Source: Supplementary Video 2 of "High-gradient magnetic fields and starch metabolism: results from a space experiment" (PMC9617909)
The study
The authors grow Brassica rapa seedlings in the dark in magnetic field chambers, in space, on a clinostat or static on the ground, and examine root growth, amyloplast size and transcription of 16 genes. Ferromagnetic steel wedges (6 mm high) placed in a strong magnetic field create high-gradient magnetic fields (HGMF).

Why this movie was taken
It is the clinorotated ground run, apparently with the flight hardware at Kennedy Space Center (1.5 rpm). A fixed camera looks through a window at one compartment containing a seed cassette, two wedges and activated charcoal cloth. Greyscale, lit by an infrared LED only during imaging; no fluorescent marker. The label y2 indicates a chamber with magnets (series Y). The overlay also carries a number that is probably temperature, and a partly hidden clock. Images were acquired every 2 min; the interval between movie frames is not stated. Frames were aligned afterwards, so the printed text can shift position. No scale bar.

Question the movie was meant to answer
How do roots grow, and in what direction, when they come near a wedge during clinorotation?

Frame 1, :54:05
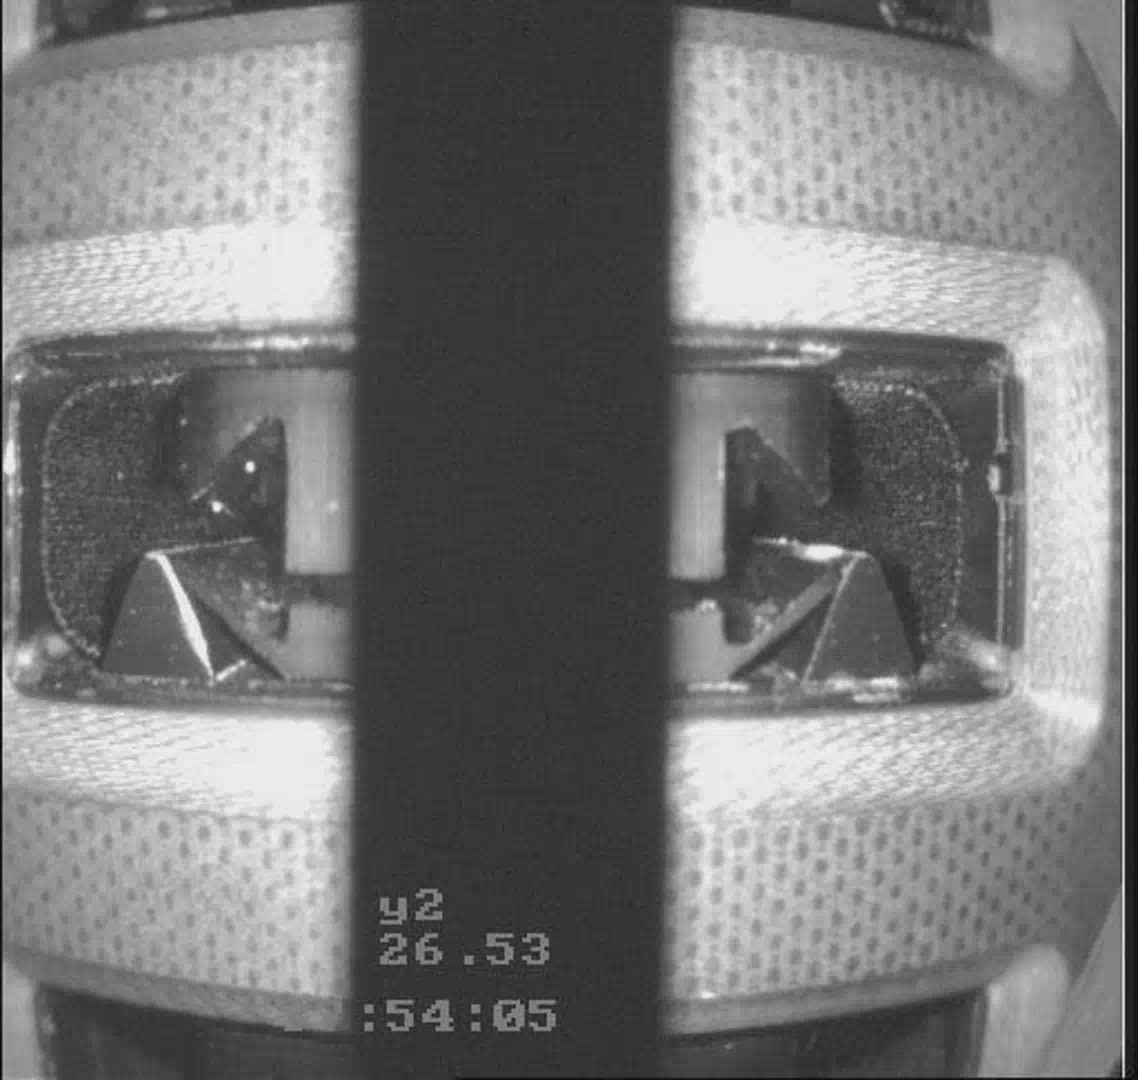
The system is a set of dark-grown Brassica rapa seedlings, with seeds held in a cassette between two steel wedges. On imbibition a seed takes up water and mobilises its reserves, and the radicle breaks through the seed coat and elongates behind its cap. Columella cells in that cap carry starch-filled amyloplasts. In other work, their sedimentation redirects auxin towards the lower flank, slowing elongation there and bending the root down. Clinorotation at 1.5 rpm turns the gravity vector once every 40 s, probably too fast for lasting sedimentation, although gravity is averaged rather than removed. Starch is more diamagnetic than cytoplasm, so the steep field near a wedge should push amyloplasts towards weaker field. If that displacement is read like sedimentation, roots should curve away from the wedge. Infrared light used only during imaging should give little phototropic cue.

The seedlings appear to be at or before root emergence: I can identify no elongated root in the gap between the cassette and either wedge. Two small bright bodies above the left wedge, one with a faint tail, could be emerging tips, but droplets are equally possible; only sustained extension would decide. The central bar may also hide germinating seeds. The chamber reads 26.53, probably °C, warm enough for rapid germination.

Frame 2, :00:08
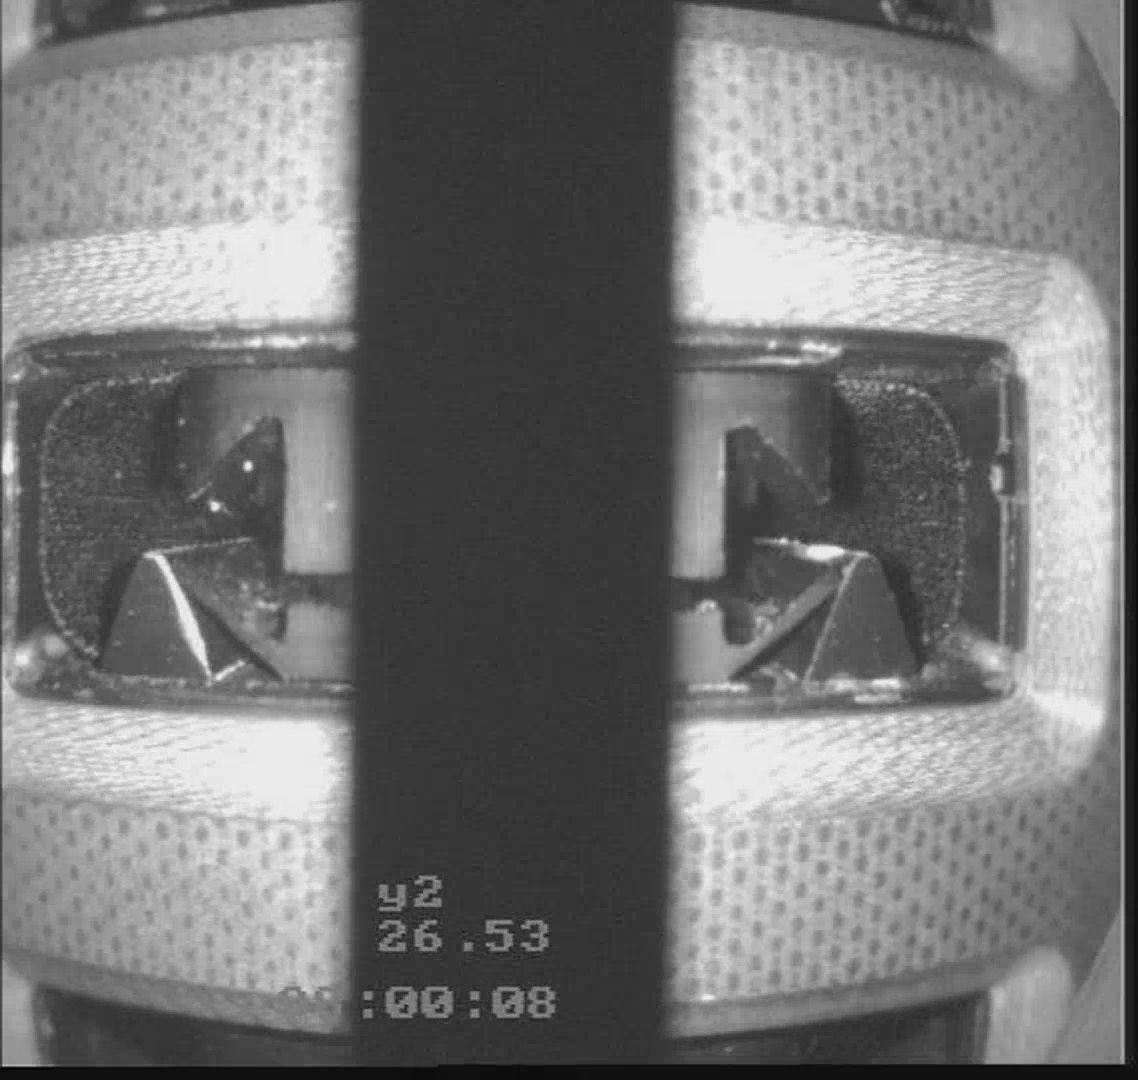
The seedlings show no resolvable growth over this interval: no root has entered the gap between the cassette and either wedge. The two bright bodies above the left wedge keep their positions relative to its edge and to the cassette, and the faint tail on one has not lengthened, so neither yet behaves like an extending root tip. That leans slightly towards droplets or fixed specks.

The test is weak, though. If the hour simply turned over, only about 6 min passed. A young Brassica root growing at a typical 0.5–1 mm per hour would add 0.05–0.1 mm, barely visible beside a 6 mm wedge. Imbibed seeds could still be mobilising reserves, or radicles elongating behind the bar, without any sign here. The chamber still reads 26.53, so temperature gives no reason for a pause. With no identifiable root near a wedge, this interval says nothing about magnetic curvature.

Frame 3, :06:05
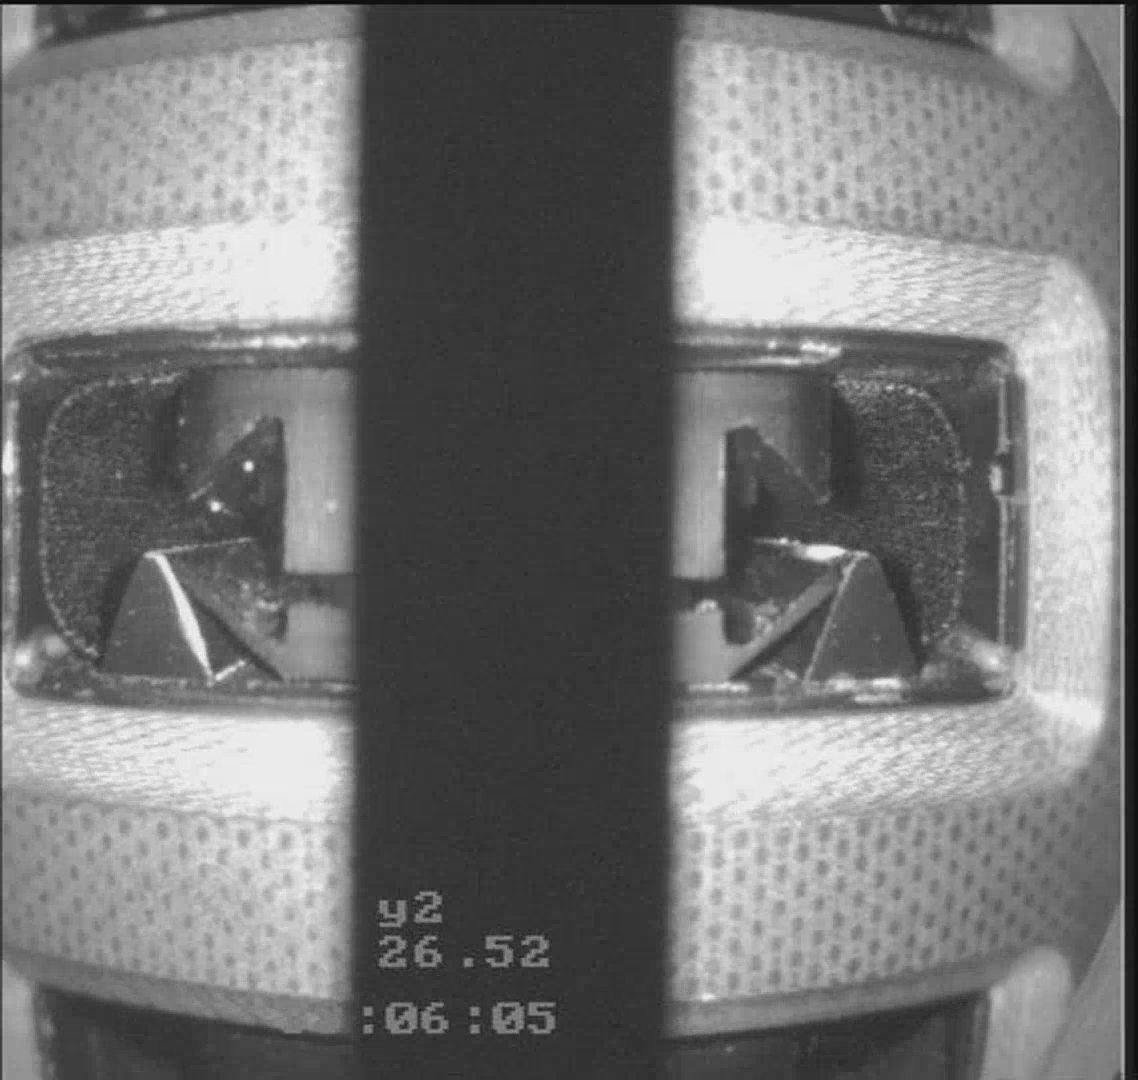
The seedlings again show no resolvable root growth. No root has emerged into the gap beside either wedge, and both bright bodies above the left wedge hold their positions relative to the wedge edge and the cassette. The faint tail on one is perhaps slightly easier to see on its cassette side, but that is within frame-to-frame noise. It would also be the wrong pattern for growth: a root elongates just behind its cap, so extension should carry the tip itself forward.

If the hidden hour did not change by more than one, the three frames are about 6 min apart and span only 12 min. Typical Brassica growth would then add just 0.1–0.2 mm, so slow elongation is not excluded, and germination could be continuing out of view. The reading of 26.52, probably °C, suggests stable conditions. Any amyloplast displacement is invisible here, and magnetic curvature remains untested.

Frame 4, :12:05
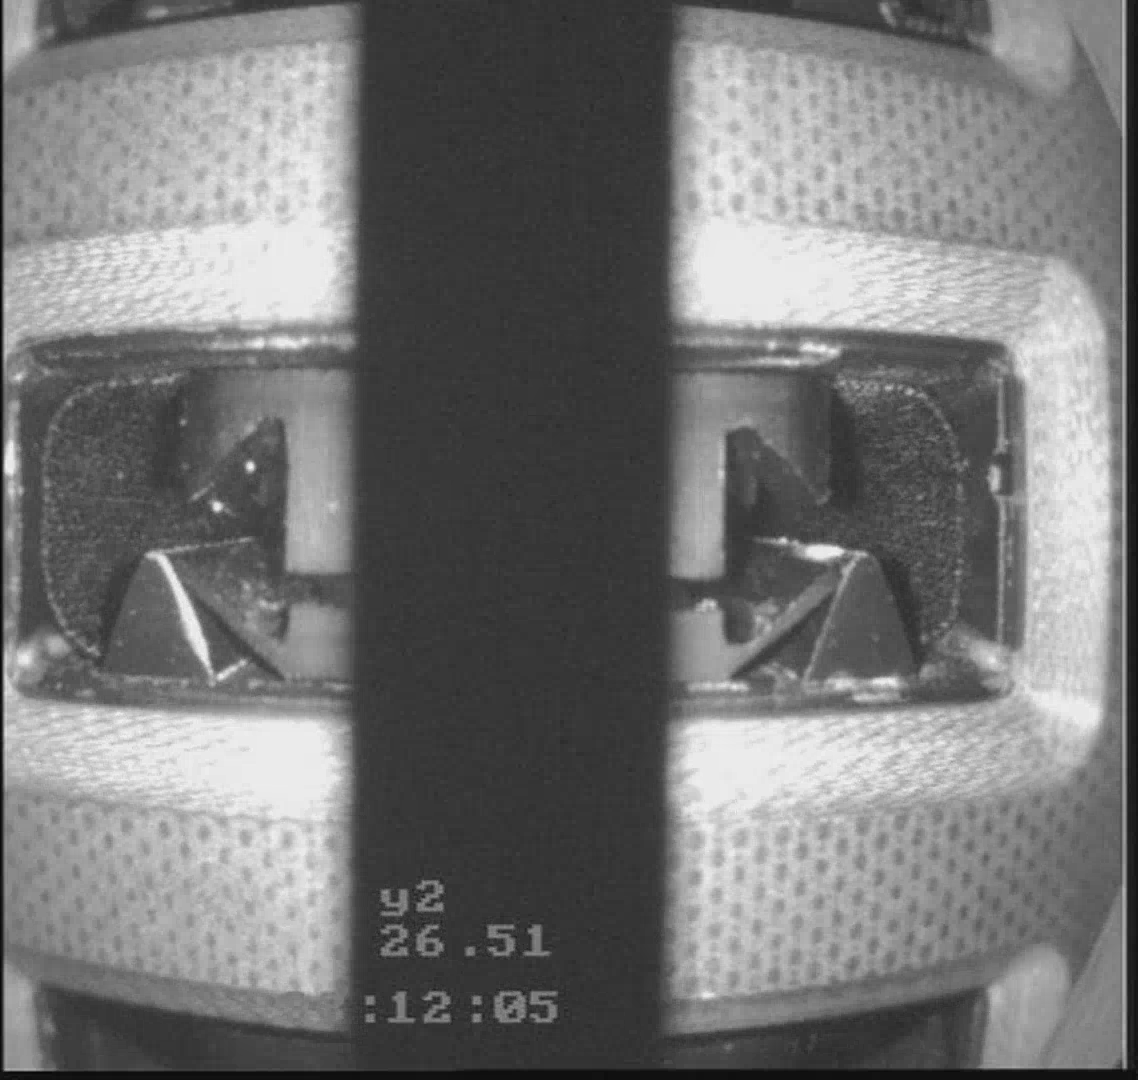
The seedlings still show no root growth in view. No root has entered the gap beside either wedge, and both bright bodies above the left wedge keep their spacing from its edge and from the cassette. The faint tail has not lengthened, so the slight strengthening suspected last time was noise.

If the frames are 6 min apart, the record now covers about 18 min, in which a root growing at 0.5–1 mm per hour would add 0.15–0.3 mm. Judged against the 6 mm wedge, the upper end of that range should begin to show, so neither body is likely to be a tip elongating at full speed across the line of sight. Fixed specks or condensed droplets now seem more likely, though a slow or just-emerging radicle is still possible.

The reading of 26.51, probably °C, gives no sign of a temperature change that would stall growth. Seeds could be germinating behind the bar, and the magnetic response remains untested.

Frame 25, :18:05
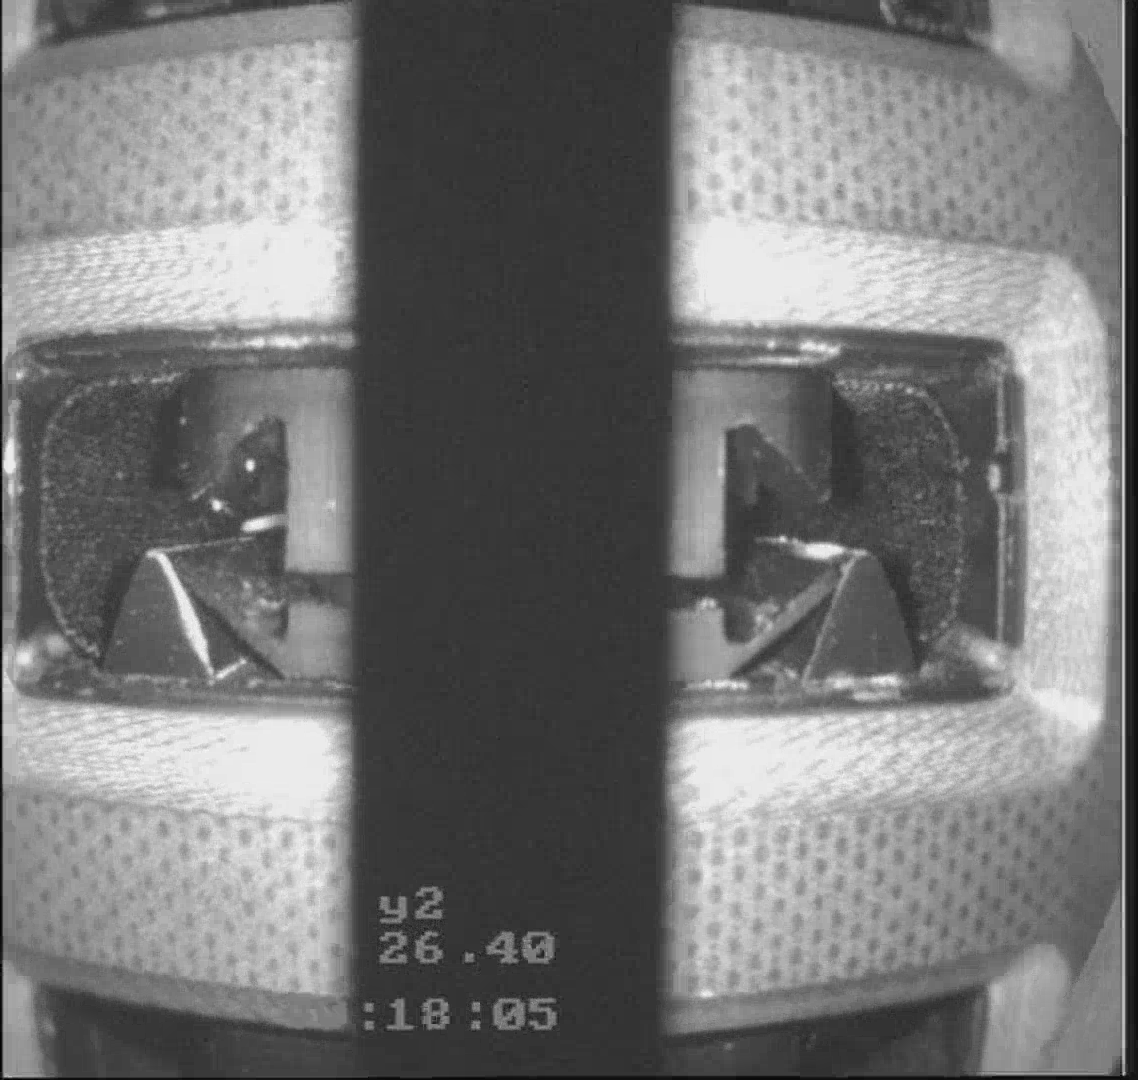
A Brassica seedling has pushed a root into the gap beside the left wedge. The blunt tip came out from behind the cassette edge at about :36–:42, some 0.7 h into the record, and has advanced ever since. Scaled roughly to the 6 mm wedge, about 2 mm is now exposed, so the root elongates near 1 mm per hour. Water-driven expansion of cells behind the cap probably supplies most of this extension.

The root is nearly straight and heads towards the wedge, but not steadily. Its heading eased from roughly 20° towards the ridge to about 12°, then returned to 18°. So small a swing, with the tip still well short of the steel, is probably circumnutation rather than steering. No lasting curvature away from the steel is evident. The tip may still be where the gradient is weak, or the response may need time; depth along the ridge cannot be judged.

The two bright bodies have not moved, so my earlier suggestion that they might be root tips was almost certainly wrong. No root is visible beside the other wedge.

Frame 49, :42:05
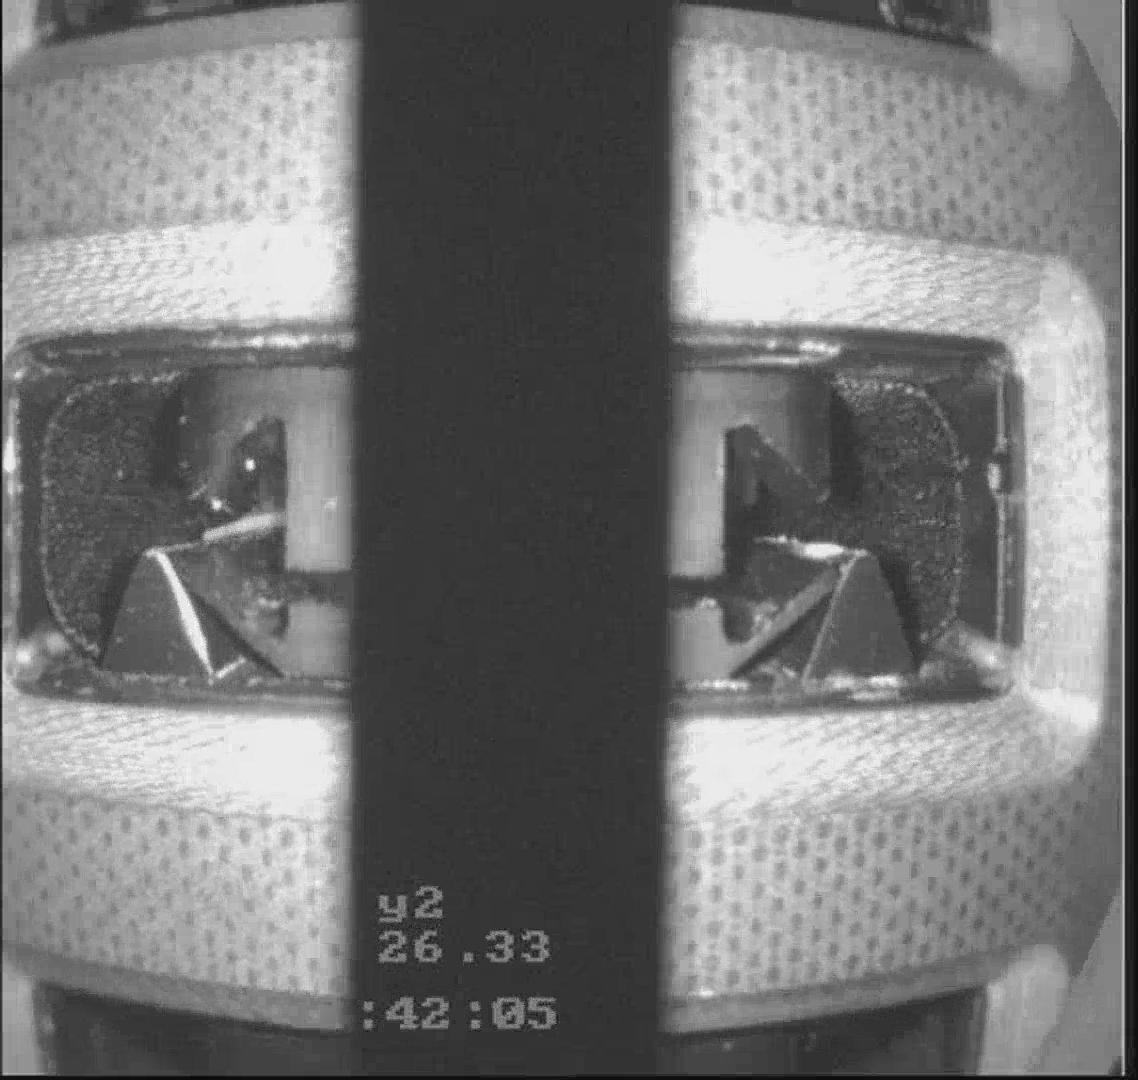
The root kept growing into the magnetised gap, and its exposed length has roughly doubled, from about 2 to 4 mm when scaled to the 6 mm wedge. If frames are still 6 min apart, about 2.4 h have passed, so the root added roughly 0.8 mm per hour. That is close to my earlier estimate, so clinorotation and the wedge's field are not obviously holding back elongation.

The root bends gently rather than running straight: its younger part inclines more steeply toward the wedge and its tip overlaps the ridge in projection. That is not the avoidance expected if displaced amyloplasts were steering it. The columella may not yet be in a steep enough gradient, the response may lag, or the tip may lie in front of or behind the ridge; contact cannot be judged.

The older part near the cassette now looks broader and fuzzy-edged, probably because epidermal cells there have stopped elongating and are growing root hairs, though individual hairs are not resolved. The other wedge still has no clear root.

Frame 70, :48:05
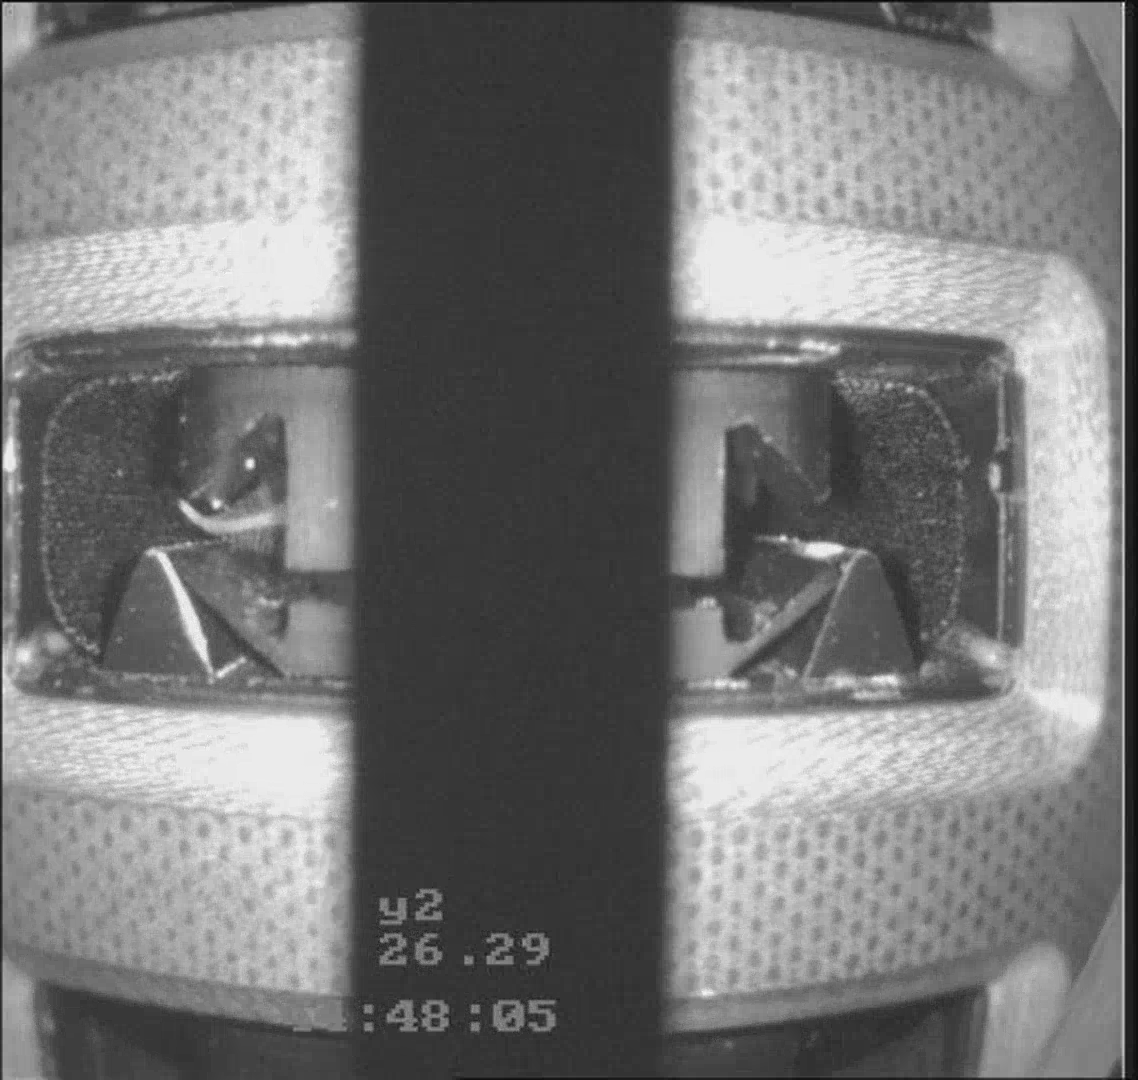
The root has turned sharply away from the wedge, as expected if the magnetic gradient steers it, and the bend is already easing. The turn began within about 6 min of the last note, just as the tip met the ridge in projection. In 30 min the heading swung from about 20° towards the steel to 35° away, and it peaked near 65–70° away roughly 1.2 h after the turn began. It has since fallen to about 47°, leaving a smooth arc of some 60°. The swing was progressive rather than a jump, so it was growth and not a root slipping free. If the root is about 0.5 mm thick, cells on the far flank must nearly have stopped elongating while those facing the wedge sped up.

In the proposed mechanism, the gradient pushes columella amyloplasts away from the wedge and auxin slows growth on the far flank; neither is visible here. The timing fits a tip reaching the steep field at the ridge, but equally touch, which bends roots away from an obstacle in other work (PMC7047216). Circumnutation or a moisture gradient could also turn one root.

Exposed length rose from about 4 to 5.5 mm, or 0.7 mm per hour, so bending did not require overall growth to stop. Faint streaks beside the older part are probably root hairs. No clear root has appeared by the other wedge.

